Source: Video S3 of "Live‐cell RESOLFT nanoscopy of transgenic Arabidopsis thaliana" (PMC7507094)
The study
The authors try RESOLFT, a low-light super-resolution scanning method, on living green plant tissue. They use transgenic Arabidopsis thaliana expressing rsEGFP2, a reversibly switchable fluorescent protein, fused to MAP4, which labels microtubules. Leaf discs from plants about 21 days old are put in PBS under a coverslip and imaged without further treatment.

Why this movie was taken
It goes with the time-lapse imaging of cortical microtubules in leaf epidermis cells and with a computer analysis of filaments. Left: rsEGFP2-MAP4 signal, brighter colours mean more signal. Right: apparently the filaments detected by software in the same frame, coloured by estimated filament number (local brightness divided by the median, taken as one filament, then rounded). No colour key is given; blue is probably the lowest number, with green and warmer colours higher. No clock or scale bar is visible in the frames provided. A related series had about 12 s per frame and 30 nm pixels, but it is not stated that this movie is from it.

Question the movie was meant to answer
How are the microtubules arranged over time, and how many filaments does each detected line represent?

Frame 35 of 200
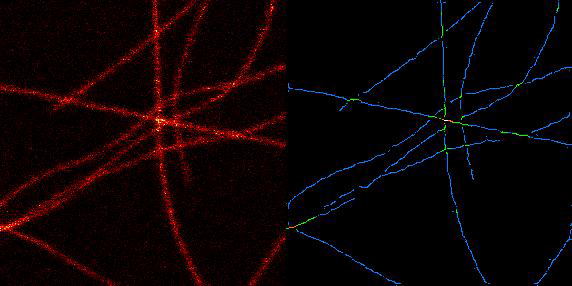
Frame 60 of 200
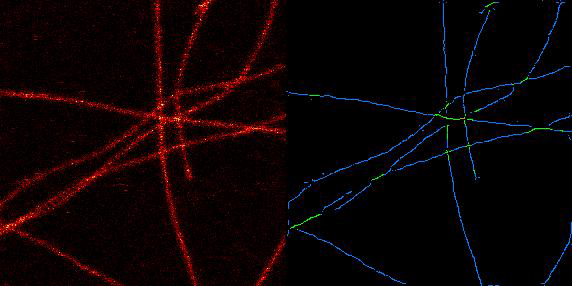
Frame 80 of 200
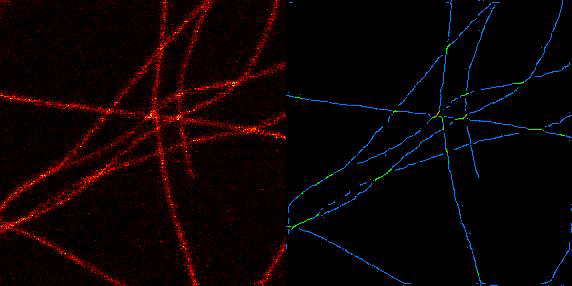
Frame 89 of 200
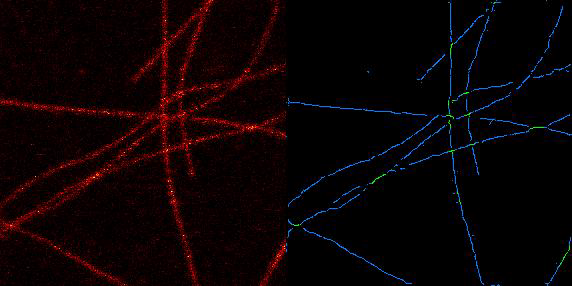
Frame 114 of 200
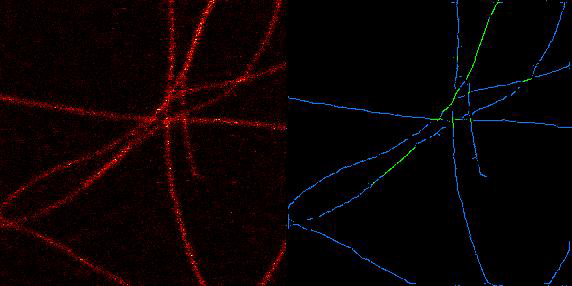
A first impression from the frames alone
Two separate rescues at the same microtubule-microtubule junction, then a collapse that runs through it. Seen: the lower oblique microtubule's left part is lost twice (around frames 36-37 and 93-96). Each time shrinkage stops near the junction with the middle oblique one, and the end regrows along the old course. The third shrinkage (frames 111-114) passes the junction and removes the whole visible polymer. Inference: the junction may be a rescue-prone site, through crosslinkers, MAP4 enrichment, CLASP-like factors or repaired GTP-tubulin lattice at the contact. The later failure could mean the site was used up or the contact was lost, or rescue may simply be probabilistic. Two events cannot exclude coincidence. Where the two lie side by side, the end is also hard to place.

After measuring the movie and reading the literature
Microtubule rescued twice, probably at different places
One leaf-cell microtubule shrinks and regrows twice before vanishing, but only one of the two regrowths is placed at the crossing with its neighbour; the other most likely began about a micrometre short of it, so the movie does not show a shared rescue site.

The claim under test needs two rescues at one place. Of two rescues, one is placed at the crossing. The tests that could show a rescue-prone junction, pooled rates matched for angle and labelled factors, cannot be run on these movies, and what can be counted does not favour it.

The three losses of the lower oblique microtubule's left arm are real. Fits of two strands put its crossing with the middle oblique one near x=91 px before each of the first two events.

In the first event the arm is essentially full in frame 36. In frame 37 its end is at 57 px (53-65 on resampling), then 47, 33 and 22. Spliced frames with known tips were recovered within 3 px. At that regrowth speed the end cannot have turned beyond about 70-77 px. At 35 nm per pixel, the end seen in frame 37 is 0.9-1.6 um from the crossing, where the strands lie about 0.2 um apart. Against this, a noisier estimator puts that tip at 68 and the next at 41, which would just allow a turn at the crossing if shrinkage were almost instantaneous.

The second event does fit: the end moves from 37 to 69 px in frames 93-94, is hidden in the crossing in 95-96, and comes out at 79, 67, 51, 45 and 23. It does not retrace its old course: the new arm lies about twice as far from its neighbour and later swings back. The third shrinkage runs through the crossing at roughly 115 px per frame.

Elsewhere, about 15 crossing passages by shrinking ends in Video S2 show no rescue at a crossing, and one apparent rescue occurs on free shaft. This is a tally by eye, mostly at steeper angles and between frames. Three of those ends (frames 26, 55, 142) were caught at or beside crossings, so brief pauses are possible. The free-shaft case looks single-filament in brightness, but the filament had been a brighter, probably double one shortly before.

The best account is ordinary dynamic instability, with one rescue at a crossing (about 75%). What is seen is where and when the end was; the turning points are inferred; every molecular cause is untested. Nothing is claimed beyond this microtubule.

The source paper, read in full, does not treat rescue; Fig S4 shows later frames for filament counting. The nearest opened work shows MAP65 crosslinks raising rescue in bundles in vitro; rescue frequencies are routine in plants.

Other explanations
1. Crossing promotes pause or rescue through crosslinkers, MAP4 enrichment, CLASP or repaired lattice (about 15%). For: the second event turns there after slower shrinkage (about 32 px/frame, 93-94) than the third (about 115); some Video S2 ends are caught at crossings. Against: first event probably turns about 1 um short; third runs through; no crossing rescue in about 15 Video S2 passages. No protein was imaged.
2. The contact zone is longer than the optical crossing, so both rescues lie in one bundled stretch (about 5%). Against: strands are separable by x about 80 and the first tip is left of that; for: the inferred turn (up to 70-77 px) is close to that limit.
3. A hidden second filament whose growing end looks like a rescue (about 4%). Against: both strands fit with similar amplitude and the third collapse removes everything in one run.
4. Misplaced ends or imaging artefact (about 1%). Against: control error at most 3 px; scan time across the arm is a few seconds.

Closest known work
Nearest: PMC3578873 (opened, passages): plant MAP65-1/4 bundling in vitro raises rescue and shortens shrinkage; same idea of crosslinks stopping a shrinking end, but for bundles, many events, with the protein known. PMC4715342 (opened, passages): Arabidopsis cortical encounters, about 87% of catastrophes encounter-linked; about growing ends. PMC3260198 (opened, passages): GMPCPP islands trigger rescue and slow shrinkage in vitro. PMC7280784 (opened, passages): CLASP, lattice repair and rescue in vitro. PMC7290007 (opened, passages): super-resolved plant microtubules with rescue and catastrophe frequencies; no rescue mapped to a crossing in the passages read. Left as new: only one rescue placed at one shallow crossing in a living leaf cell, which is an anecdote. Aumeier 2016 and Dimitrov 2008 seen only as citations, not opened.

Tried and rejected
Summed-band step fitting was noisy and disagreed with the later method in frame 37 (68 against 57); the two-strand fit was preferred because of its spliced-tip controls and resampling. It cannot place a tip inside the crossing (x about 87-105). Pooling across movies was by eye; no rate statistic is claimed. Video S1 contains near-duplicate frames. Literature searches brought up no study mapping rescues to plant crossings; PMC only.

